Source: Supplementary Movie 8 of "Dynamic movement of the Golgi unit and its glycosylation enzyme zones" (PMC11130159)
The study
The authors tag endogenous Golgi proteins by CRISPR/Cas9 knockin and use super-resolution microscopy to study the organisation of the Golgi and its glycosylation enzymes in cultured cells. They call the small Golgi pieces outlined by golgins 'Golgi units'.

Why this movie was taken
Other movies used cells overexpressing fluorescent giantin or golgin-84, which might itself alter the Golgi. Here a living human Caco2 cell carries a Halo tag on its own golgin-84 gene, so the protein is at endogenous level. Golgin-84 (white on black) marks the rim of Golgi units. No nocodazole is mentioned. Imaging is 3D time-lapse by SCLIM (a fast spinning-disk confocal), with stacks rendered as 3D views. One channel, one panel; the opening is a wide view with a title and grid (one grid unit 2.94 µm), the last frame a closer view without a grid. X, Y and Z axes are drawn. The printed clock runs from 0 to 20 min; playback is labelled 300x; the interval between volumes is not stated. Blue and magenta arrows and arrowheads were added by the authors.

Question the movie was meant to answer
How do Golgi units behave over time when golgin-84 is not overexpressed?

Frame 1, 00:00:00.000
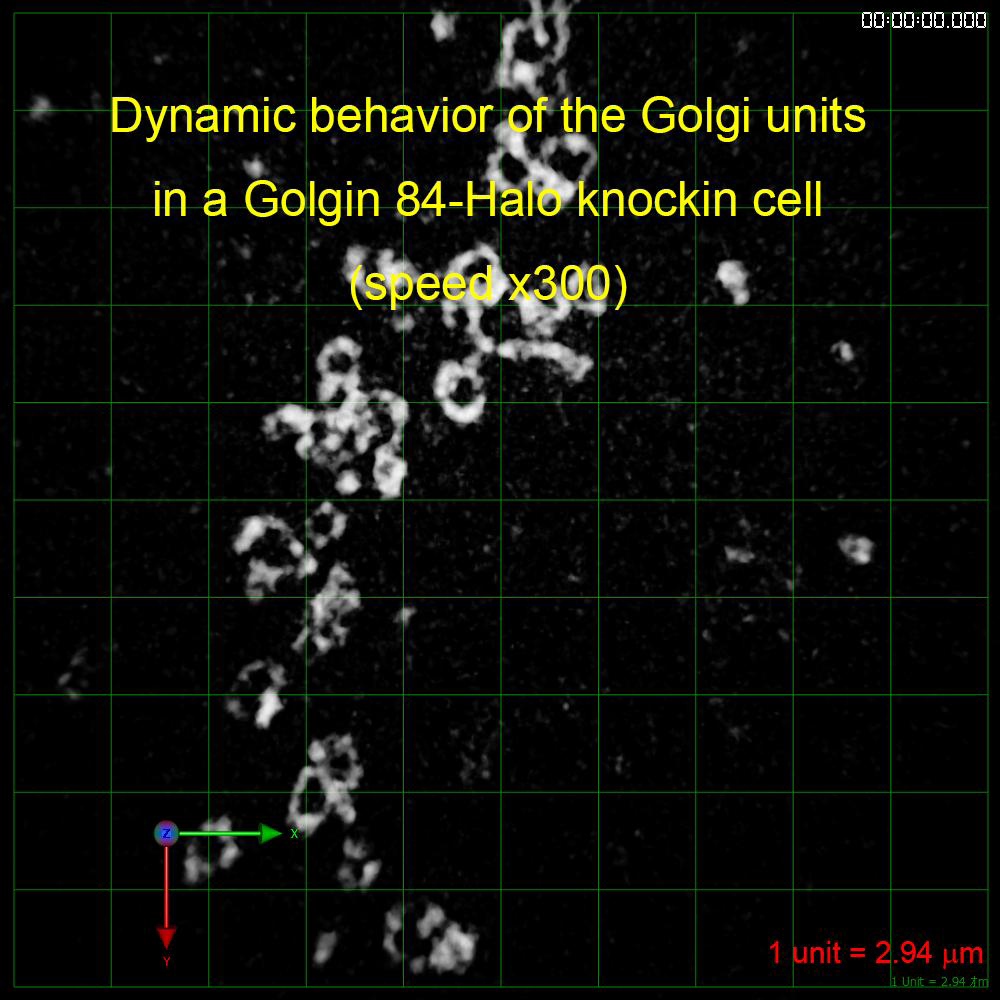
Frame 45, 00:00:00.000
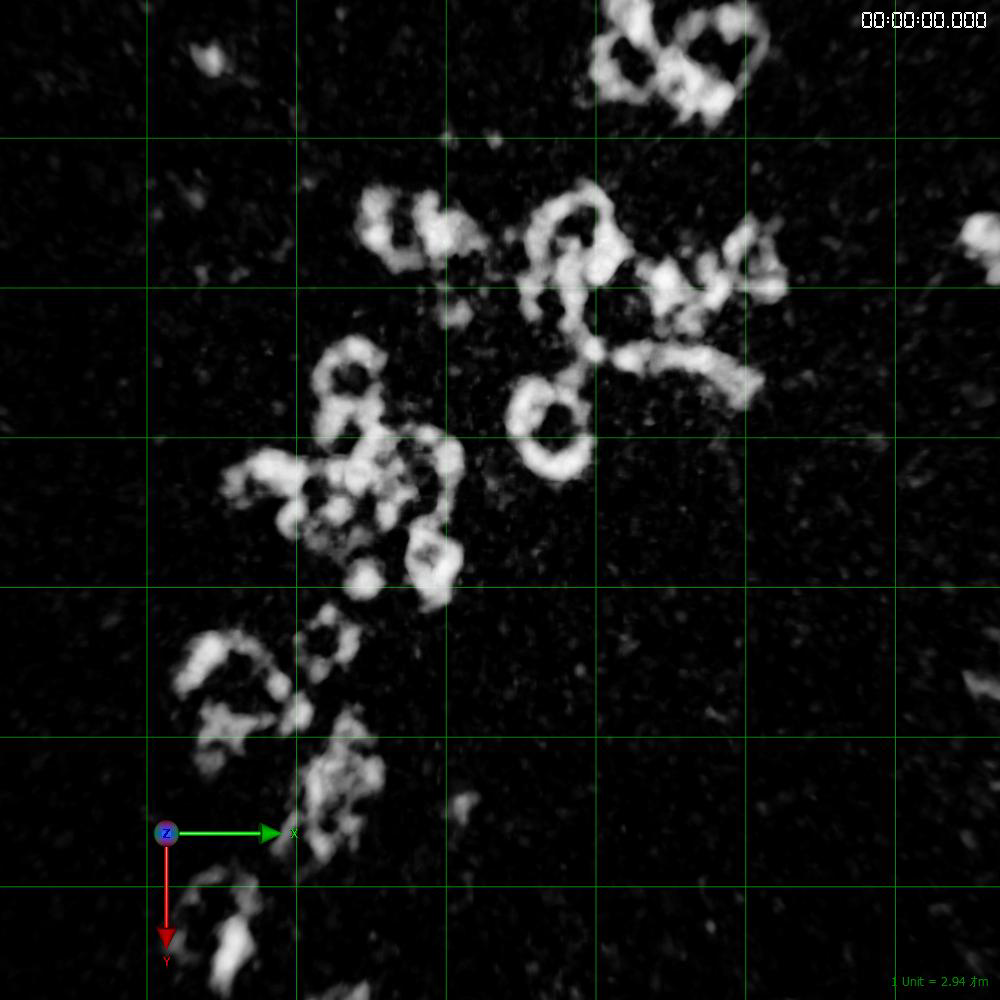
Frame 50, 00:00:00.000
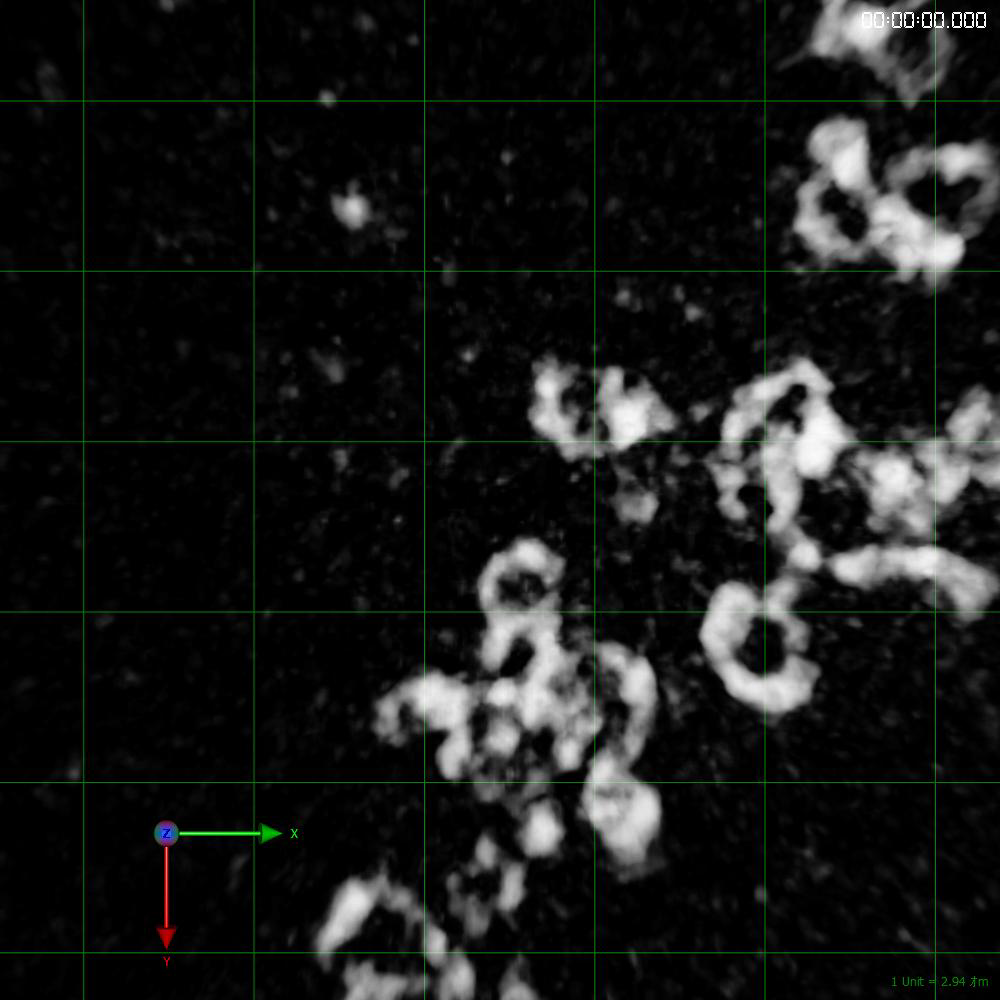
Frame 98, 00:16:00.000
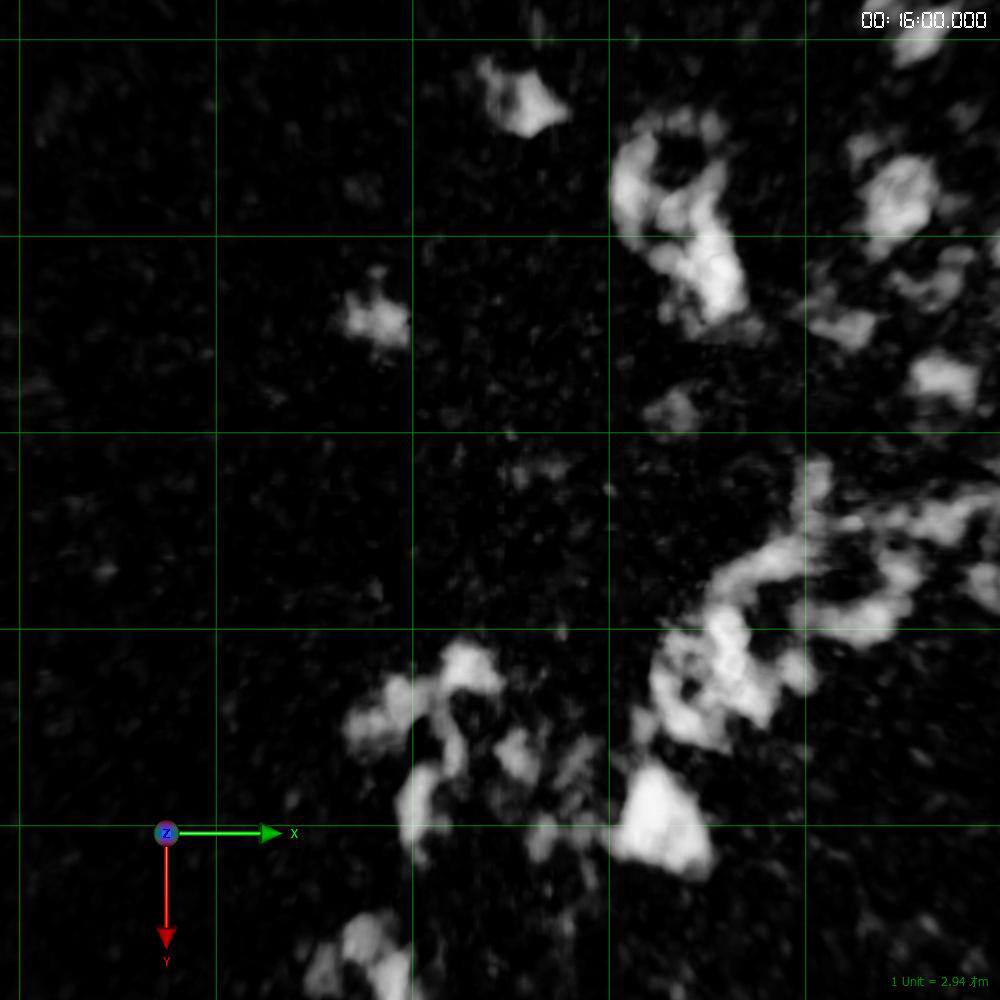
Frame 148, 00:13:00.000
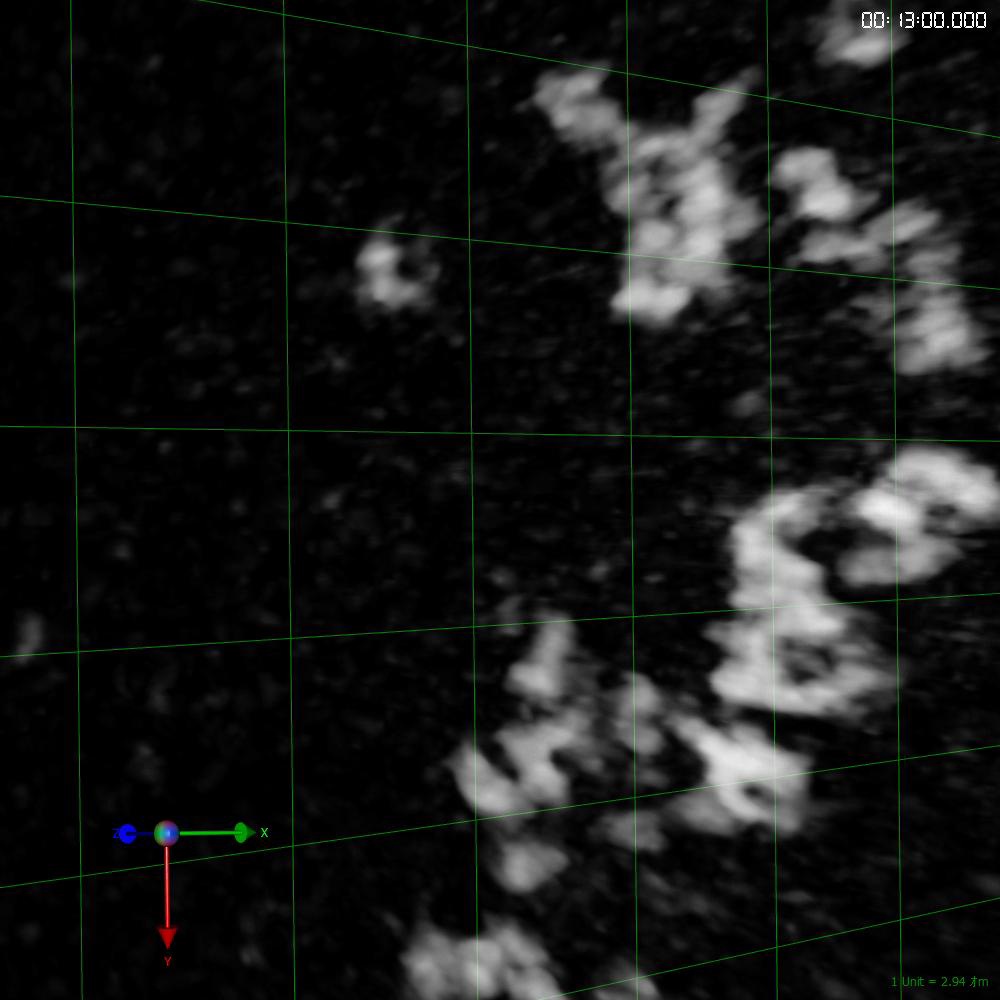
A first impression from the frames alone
Failed first reach, withdrawal, then a fast crossing once the donor link has thinned. The frames show a dim beaded strand reaching or nearly reaching the acceptor at 4 min, the ring back on a short stalk by 5 min, renewed stretching by 9 min, thinning of the donor link at 10 min, and a move of about 2 µm completed by 12 min. Both views agree. The inference is that release from the donor or capture by the acceptor limits exchange, not transport. The unit may be in a tug-of-war between motor pull and an elastic membrane tether.

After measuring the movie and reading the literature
A Golgi piece changes partners after brief bridge
In one living cell a faint strand appears for a single minute between two Golgi pieces, and eight minutes later part of one piece joins the other, but snapshots a minute apart cannot show that the strand was a failed attempt or what held the piece back.

The tests that the mechanism needs, faster volumes, labelled microtubules and cutting the link, cannot be run on these movies. What follows rests on one candidate strand and one transfer in one cell.

Golgi pieces in this human cell, outlined by golgin-84 at its natural level, keep changing partners. The first reader proposed that one piece tried to reach a neighbour at 4 min, fell back, and crossed quickly once the link to its old cluster had thinned. From this the reader inferred that release or capture limits exchange.

The pictures are largely as described once sorted by the printed clock, because frames 62 and 63 are swapped. At 4 min a body about 1.4 µm long lies between donor and acceptor. Face-on, the weakest point of the path is 27 grey levels, against 3-5 at other unattached times and 5-7 in empty background. In the oblique view it is only 9, against 3-6. At 5 min it is gone. At 12 min a fragment is joined to the acceptor (68) and cut from the donor (3).

Three parts of the account do not hold. First, the 4 min body is not shown to belong to the donor: the weaker neck faces the donor, about 10 against 42 in the oblique view. A separate carrier or an acceptor protrusion fits as well. Movie 3 shows puncta in a gap before a thin tubule spans it. Second, the crossing is not fast: about 1.6 µm in that minute, within ordinary tip steps of 0.9-1.6 µm. Third, the donor link does not thin steadily. It reads 19 at 9 min, then 33 and 61, before parting.

Whether release must precede capture was scored in two transfers. In the main movie both fall within one minute, so the order is unresolved. In Movie 7 the unit attaches to a new partner at about 12.5 min while its old link is strong (81), and the old link is finally lost only from about 17 min. That link also reads low at 13-14 min, which may be flicker or an overlaid arrow, so this is a caution, not a disproof. In the last panel of the main movie a ring touches at 7-8 min, is apart at 9 and attached again from 10 min, so contact can be reversible.

The authors mark this detachment, attachment and fusion. A review already describes tubules from donor stacks docking and fusing with acceptors. Supplementary Fig. 6 could not be opened. What is left is one undersampled example of a known process, with a possible but unproven failed first contact.

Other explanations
The first three concern only the 4 min strand.
1) Failed reach by the donor (about 35%). For: donor ring becomes a spike at 4 min and is a ring again at 5 min; the strand lines up with the spike. Against: the weakest neck faces the donor (28 face-on, about 10 oblique); one volume only.
2) Separate carrier, or a protrusion from the acceptor (about 45%). For: neck asymmetry; the acceptor also changes shape; Movie 3 shows free puncta in a gap at 5:50-6:20 before a tubule spans it. Against: alignment with the donor spike.
3) Motion during the volume scan, or deconvolution and opacity display, breaking a continuous object (about 20%). For: volume time for this movie was not found and the display is an opacity rendering. Against: no break of this kind in the 12 min attachment.
4) Separate claim: donor release limits exchange (about 10%); tug-of-war is not testable here. For: strong donor link (117) at 4 min without transfer, weaker (61) at 11 min before transfer. Against: one case each; the link was weaker at 9-10 min (19, 33) without transfer; the crossing is not fast; in Movie 7 the unit attaches to its new partner (52) at about 12.5 min while the old link is 81, and the old link is finally lost only from about 17 min. Limit of that counterexample: its old link also reads low in between (10, 17 and 6 at 13-14 min, then 86 at 14.5). Those lows may be real flickering or the overlaid arrowhead cutting the path, and the movie is a 2D projection. The author arrows agree with the order.

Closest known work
PMC9263219 (opened, review; nearest): states that live imaging showed tubules from 'donor' stacks elongating with dynein and microtubules, docking and fusing with 'acceptor' cisternae, with BARS-driven cleavage. Same process; no failed attempt or limiting step in the passages read. The primary papers it cites were not opened.
PMC11130159 (opened, source): same attachment, detachment, fusion and tubule bridging; does not discuss failed reaches or order of release and capture in the passages read.
PMC6732663 (opened): giantin loss increases lateral connections between stacks; no reaching events in the passages read.
PMC4021352 (search result only): opposing motors in ER-to-Golgi carriers; different membrane.
Left as new: at most one unproven failed contact and the order of link changes in one transfer.

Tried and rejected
File order of frames: rejected, 62 and 63 are swapped against the clock. Oblique view as a second confirmation: rejected, same volumes. Integrated brightness to find where the strand's membrane came from: rejected, because opacity rendering and fixed boxes do not conserve signal (donor region at 3, 4, 5 min 1021, 721, 1283; strand 257; acceptor 1988, 2980, 1418). A donor loss at 4 min is in the direction rival 1 predicts, but the acceptor change is far larger than the strand. Unusually fast crossing: rejected. Steady thinning of the donor link: rejected. Movie 7 low link values: not used, because overlay arrows can cut the path.

